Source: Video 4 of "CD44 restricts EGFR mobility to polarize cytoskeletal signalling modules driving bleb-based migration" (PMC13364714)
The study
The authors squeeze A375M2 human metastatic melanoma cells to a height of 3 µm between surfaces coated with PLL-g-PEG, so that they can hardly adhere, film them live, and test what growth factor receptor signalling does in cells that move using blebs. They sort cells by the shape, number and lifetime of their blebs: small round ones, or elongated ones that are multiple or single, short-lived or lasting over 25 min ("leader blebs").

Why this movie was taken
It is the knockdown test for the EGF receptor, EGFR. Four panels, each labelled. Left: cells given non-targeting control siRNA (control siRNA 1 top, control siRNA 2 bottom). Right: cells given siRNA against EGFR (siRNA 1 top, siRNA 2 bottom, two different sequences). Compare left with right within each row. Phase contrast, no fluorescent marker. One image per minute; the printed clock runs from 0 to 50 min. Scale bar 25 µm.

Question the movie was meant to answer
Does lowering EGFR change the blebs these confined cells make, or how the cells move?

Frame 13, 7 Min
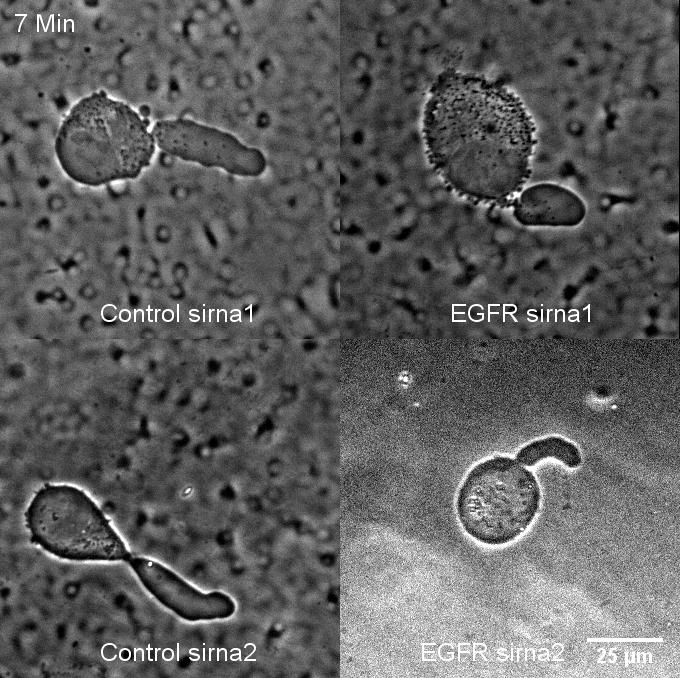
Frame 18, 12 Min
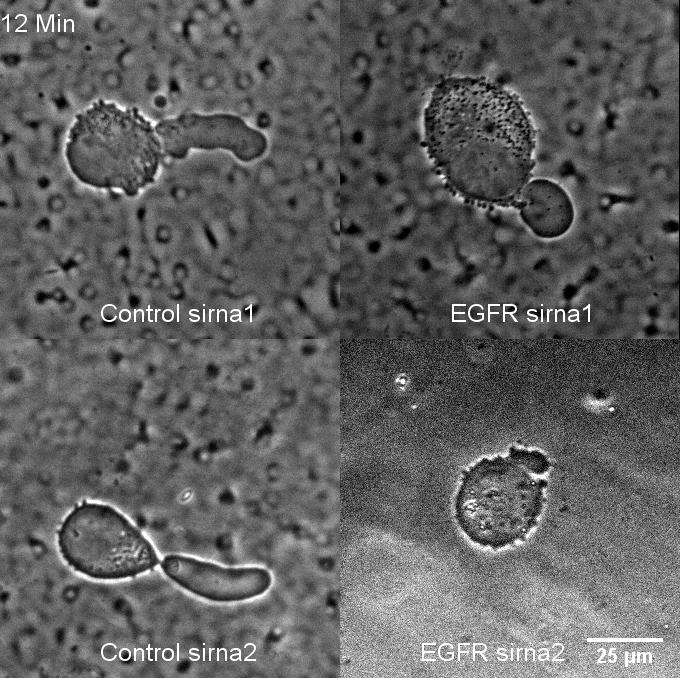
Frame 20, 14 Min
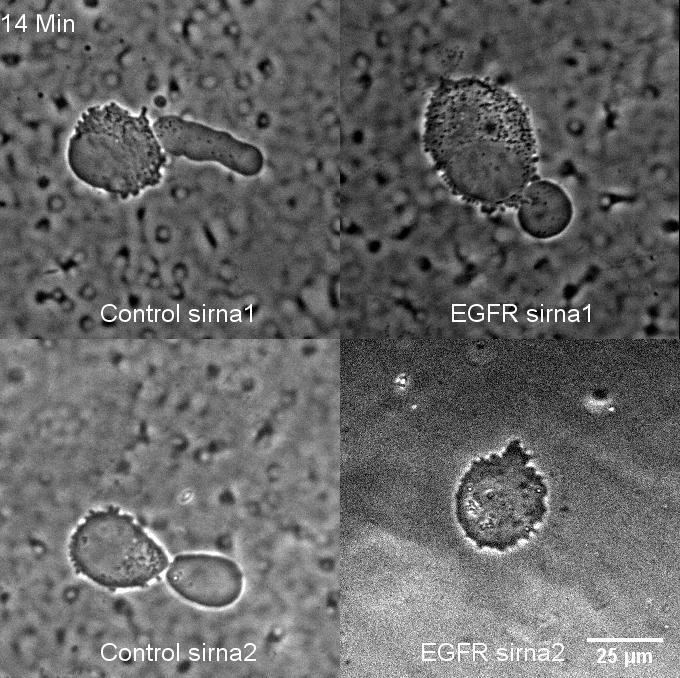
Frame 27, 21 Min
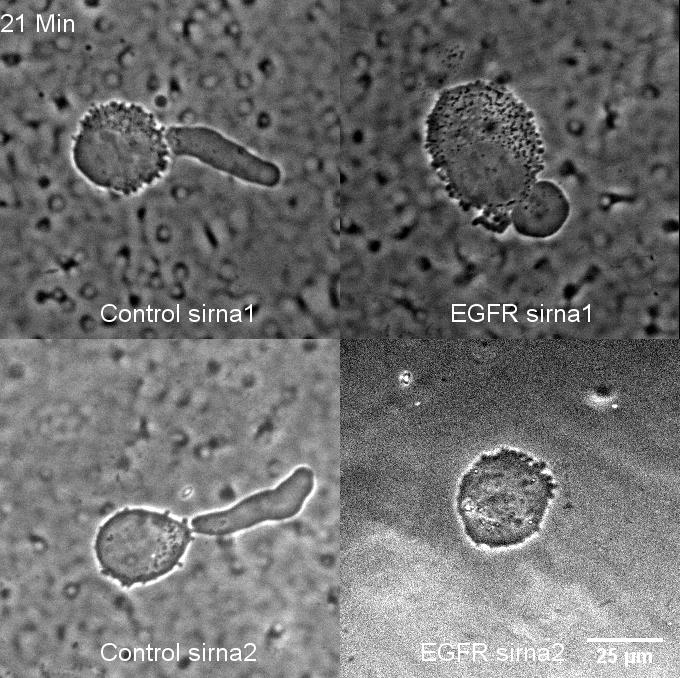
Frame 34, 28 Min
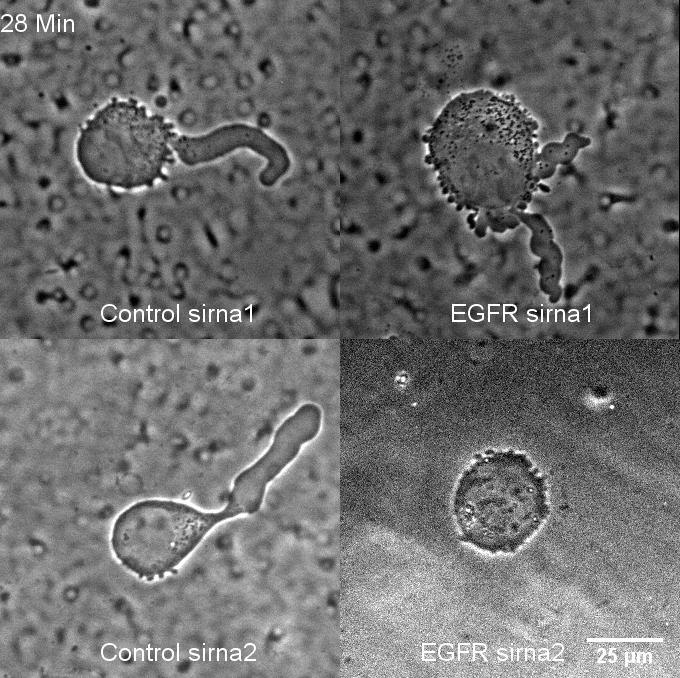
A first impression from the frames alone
The control cell seems to advance by rebuilding its neck farther along the bleb, not only by dragging one neck forward. Seen: at 2-4 min the old neck opens into a long cone that admits granules, and by 5 min a tight neck stands well forward of the old one. At 15-17 min the rounded bleb thins into a stalk with a constriction at each end; by 18 min only the far constriction remains and the stalk has become the body's front taper. At 27-28 min and 47-48 min the junction is again a stretched stalk, with a small swelling at 48 min. By 30 min the step is undone and the bleb base sits back near the body. Inference: the contractile ring dissolves and re-forms distally, so former bleb becomes body in discrete steps. The usual leader-bleb picture is cortical flow into one myosin-rich neck. Neither knockdown cell shows a comparable forward relocation.

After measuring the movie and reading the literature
Bleb neck stretches, slides forward and retightens
In one squeezed melanoma cell, the narrow waist between the cell body and its large leading bleb stretched and moved forward five times in 50 minutes; four of the five look like one waist sliding, and only one shows two waists at once.

A confined melanoma cell moves behind one long bleb joined to the body by a narrow neck. The first reader proposed that the Control 2 cell advances by dissolving this neck and rebuilding it farther along the bleb. The direct test, myosin and actin imaging every few seconds, cannot be run on this unlabelled film at one image per minute, so the mechanism is untested.

The shape changes are real. In this one cell the neck makes five forward excursions. In the first it widens into a granule-filled cone and is tight again at 5 min, about 14 µm ahead of its position at 0 min. In the second a stretched stalk shows two constrictions about 5 µm apart at 17 min, and one at 19 min. The third advances and is undone by 30 min.

Rebuilding is not what most frames show. Two measured constrictions occur in 1 of 5 excursions; an unmeasured knot at 48 min might be a second. In the first the narrowest point passes 82, 93, 97, 107, 129 and 125 px, widening from 4.0 to 6.5 µm and narrowing again, as one dilating, sliding neck would. Two points count against this: the raw 3-min minimum was at 138 px, which I judged a granule artefact, and the 3-4 min step of 7 µm could hide a jump. From 5 to 14 min the rear advances 17 µm with one tight neck in 10 of 10 frames, so relay is not needed for advance. Granules just ahead of the neck stay on the bleb side at 6-15 and 16-19 min, but they were not tracked individually and fluid can push them.

At 17 min a handover is possible. However, the rounded bleb had just put out a side bud, so the front constriction may be a new bleb's base, and the stalk also swings sideways. One event cannot separate these.

Among four other movies, one untreated 'Dynamic' cell shows gradual widening and retightening; none shows paired constrictions, with sparse sampling in three. The knockdown comparison is uninformative: one cell per siRNA, with large blebs that do not last.

The source text passages do not mention neck relocation, and Fig. 1l shows this cell at three times only. Extended Data Fig. 1 could not be opened before calls ran out, and the peer review file was unreadable. Earlier work describes a myosin-rich neck and long necks after ADF/cofilin-1 loss.

Verdict: in this cell the neck stretches and slides, a modest variation on known behaviour; discrete rebuilding as its way of advancing is not supported.

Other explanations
1. Ring dissolves and re-forms distally (the reader's view). For: two constrictions in 1 of 5 excursions, possibly 2; stalk becomes the body's taper at 18-19 min; the 3-4 min step; the set-aside 3-min dip at x 138. Against: no accepted second constriction in the other profiled excursions, one neck in 10 of 10 frames at 5-14 min, granules not left on the body side. As the general mode about 10%; for event 2 alone about 20-25%. Needs myosin and actin imaging at seconds; not possible here.

2. Event 2 is bleb-on-bleb growth: the rounded bleb puts out a side bud at 15 min, the old lobe deflates into the stalk, and the new bleb's own base is the front constriction. Against: the 17-min constriction lies nearer the body than the bud base did. About 40-50% for event 2.

3. Event 2's second constriction comes from bending of a thin stalk (it swings about 20 px between 16 and 17 min) or phase halo. About 20%.

4. Loss of EGFR blocks relocation. Not testable: one cell per siRNA, and their large blebs shrink or are replaced.

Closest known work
Nearest opened: PMC8253594 (ADF/cofilin-1; passages): myosin and cofilin-1 at leader bleb necks; losing ADF and cofilin-1 gives abnormally long necks, in about 30% of cells. Same: A375-M2 leader blebs with a neck that can lengthen. Different: there a lasting knockdown defect, here brief and reversible in a control cell. Left as new: only the minute-scale stretching and sliding in one control cell, plus one possible handover.

PMC4522647 (Logue 2015; passages opened): confined A375 leader blebs, myosin II concentrated in a thin neck, retrograde flow to it, contents trapped by it. The passages read do not describe neck relocation.

Abstract or opening only: PMC4328143 (stable-bleb cells, invariant shape), PMC12148041 (travelling actomyosin waves in swimming fly cells), PMC4612727 (actomyosin rings that form at an edge and migrate in Ciona).

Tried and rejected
Halo fill failed in nearly all frames; marker watershed leaked in many, and its masks were used only for frames with good outlines. Automatic path widths and kymograph picked up granules and spicules and were rejected; they also gave scattered extra minima that I did not interpret. First script failed on import. Hand-placed axes may bias the profiles towards the neck I saw. The EGFR siRNA 1 zoom cut off most of its neck. Extended Data Fig. 1 request refused: no calls left.

